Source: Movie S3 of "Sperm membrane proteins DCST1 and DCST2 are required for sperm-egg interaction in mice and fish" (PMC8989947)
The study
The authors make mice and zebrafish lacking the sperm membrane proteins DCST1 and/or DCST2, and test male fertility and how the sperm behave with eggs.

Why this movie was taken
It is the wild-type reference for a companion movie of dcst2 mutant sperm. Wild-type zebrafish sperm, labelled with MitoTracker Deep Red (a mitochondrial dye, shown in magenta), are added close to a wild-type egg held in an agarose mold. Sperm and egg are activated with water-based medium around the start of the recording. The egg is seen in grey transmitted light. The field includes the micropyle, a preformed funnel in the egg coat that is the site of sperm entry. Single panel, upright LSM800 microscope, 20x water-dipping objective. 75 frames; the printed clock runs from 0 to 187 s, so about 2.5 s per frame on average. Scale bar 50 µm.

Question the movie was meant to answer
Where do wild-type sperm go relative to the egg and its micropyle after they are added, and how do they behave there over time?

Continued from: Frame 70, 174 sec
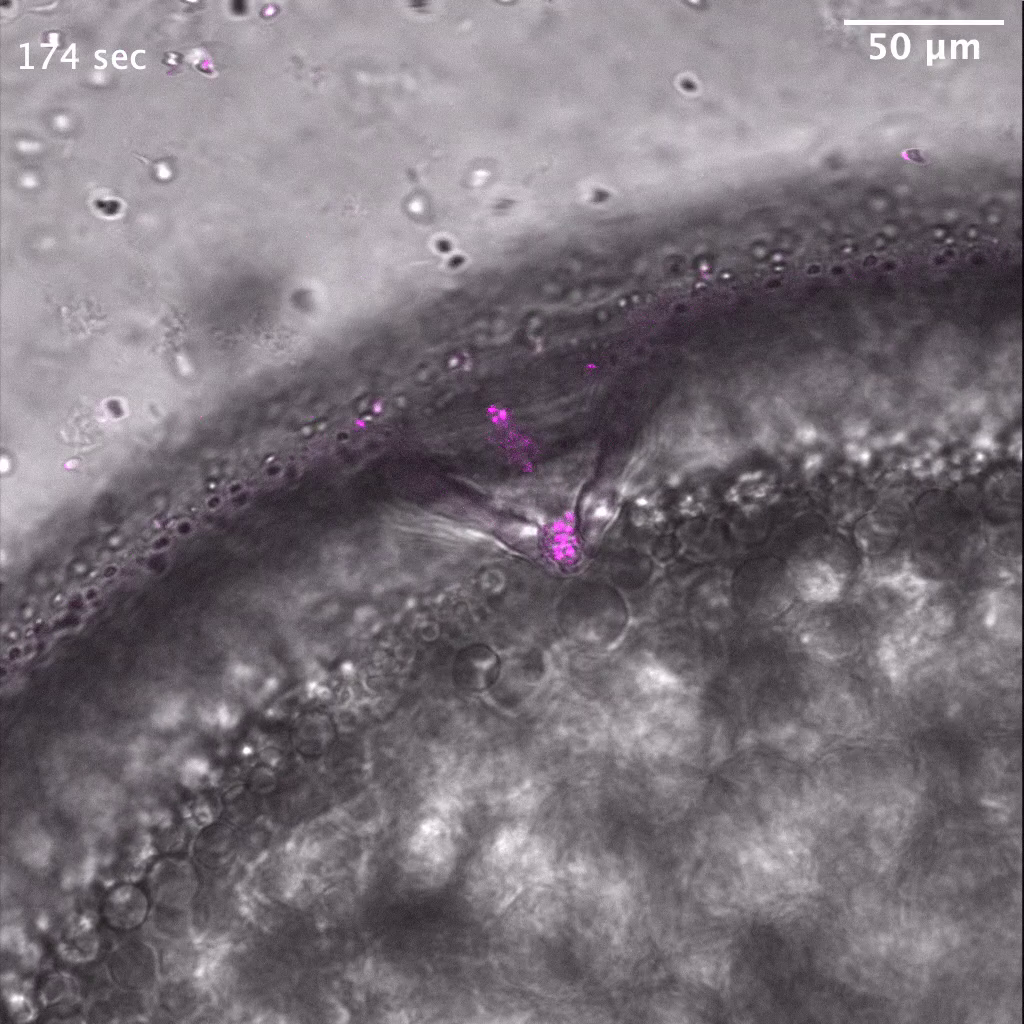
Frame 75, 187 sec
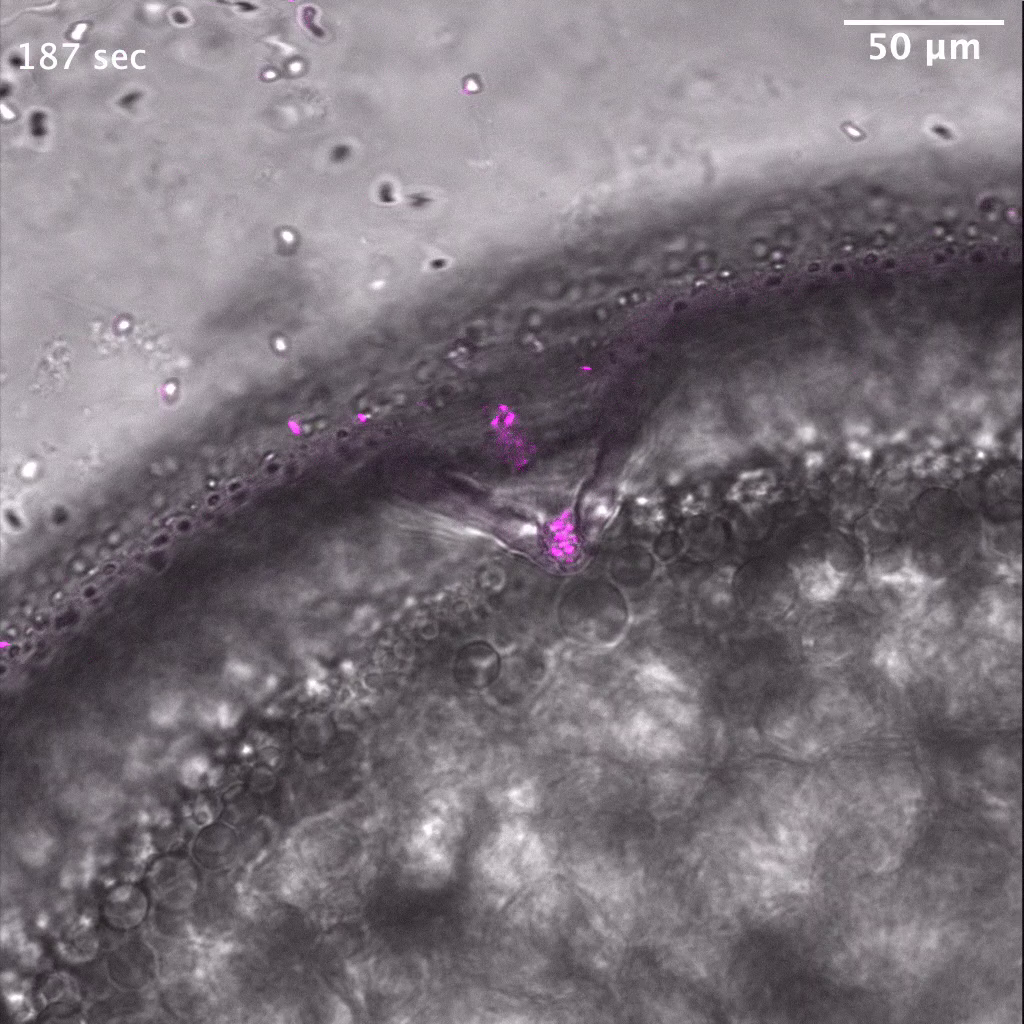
Wild-type sperm are now held in two separate groups, and neither visibly advances before the recording ends. The inner cluster stays about 17 µm long with very little rearrangement from frame to frame, so the stacking there has stalled, as expected if the narrow channel is full or its sperm are stuck. A thin rim of the funnel tip lies beneath it, so its sperm may not all touch the egg.

Further out, the clump near the funnel mouth resolves into several MitoTracker spots that still rearrange, while the patch below it stays speckled, probably because its sperm wriggle or lie slightly out of focus. A gap of over 10 µm separates this group from the inner cluster, so wall adhesion or clumping fits the outer group better than a single queue from the tip.

Other sperm still come and go on the chorion, but single spots linger beside and in the mouth, so the outer coat can hold a few. The chorion remains 3-4 µm further out from the cortex than at 48 s, the large vesicles show no obvious release, and no labelled sperm appears in the cytoplasm. Wild-type sperm therefore reach the inner micropyle and remain there, but fusion is not shown.

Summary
The zebrafish chorion funnels sperm through one preformed opening, the micropyle, to the egg. From 0 to 48 s the funnel was empty; an abrupt loss of contrast at 48 s probably marks the addition of sperm or medium. MitoTracker-labelled sperm first appeared at its mouth at 65 s, were inside it by 68 s and about 5 µm from its tip by 73 s. They formed a persistent speckled patch there by 98 s. That patch became separate, nearly still spots by about 124-149 s, probably as crowding, adhesion or fading motility restrained the cells. Between about 154 and 162 s the cluster lengthened to roughly 17 µm, and a clump that reached the mouth at 156 s settled there by 164 s and was joined by a speckled patch just below it; both groups remained at 187 s. Sperm elsewhere mostly came and went, with a few lingering on the chorion or the funnel wall. The chorion, funnel and egg drifted together by about 2 µm up to 48 s; afterwards the chorion and funnel moved outward from the cortex by a further 3-4 µm, while the large vesicles beneath the tip persisted. A thin rim seems to lie beneath the inner cluster at 149 and 187 s, so contact with the egg membrane is unresolved.

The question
Wild-type sperm enter the micropyle and accumulate toward its inner end within about 30 s of the first detected arrival, then remain there to the end. The movie answers this clearly for location and retention: compare the empty funnel at 48 s with the clusters at 98, 149 and 187 s. It answers only partly for behaviour. Sperm in the cluster become less mobile, but tracks cannot be followed at 2.5 s per frame, so guidance cannot be separated from chance entry and trapping. No frame shows binding or fusion, and no labelled sperm is evident in the cytoplasm. In the companion recording, dcst2 mutant sperm also cluster at the inner end, but from about 77 s that cluster moves back toward the funnel mouth, whereas the wild-type cluster holds its place for about two minutes. With one recording of each, and some focus change in the mutant one, this suggests that Dcst2 matters for staying at the egg more than for finding the micropyle.

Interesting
First, the inner cluster is about 11 µm wide and seems to stop a few micrometres above the tip outline (149, 187 s). In other work the last part of the canal is about 2.3 µm wide and admits one sperm head (PMC8762341), so most of these sperm may be waiting outside it rather than touching the egg. Moderately sure; test with an egg-membrane marker and fast three-dimensional imaging.

Second, a separate group settles near the funnel mouth, more than 10 µm from the inner cluster (164-187 s), and extends to a spot held in the funnel since 91 s. The wall may be sticky, or tiring sperm may clump. The grouping is clear, its cause is not; test by adding sperm at different times after activation, and immotile sperm or beads to separate swimming from flow.

Third, the chorion shifts outward by 3-4 µm over about two minutes, beginning after 48 s, with no obvious loss of the large vesicles in this plane. Slow early lifting by an activating egg is the simplest reading, because in other work water alone activates zebrafish eggs, but tilt or focus drift could mimic some of it. Low to moderate confidence; test with a calcium reporter, a cortical-granule label, an egg without sperm and longer recording.

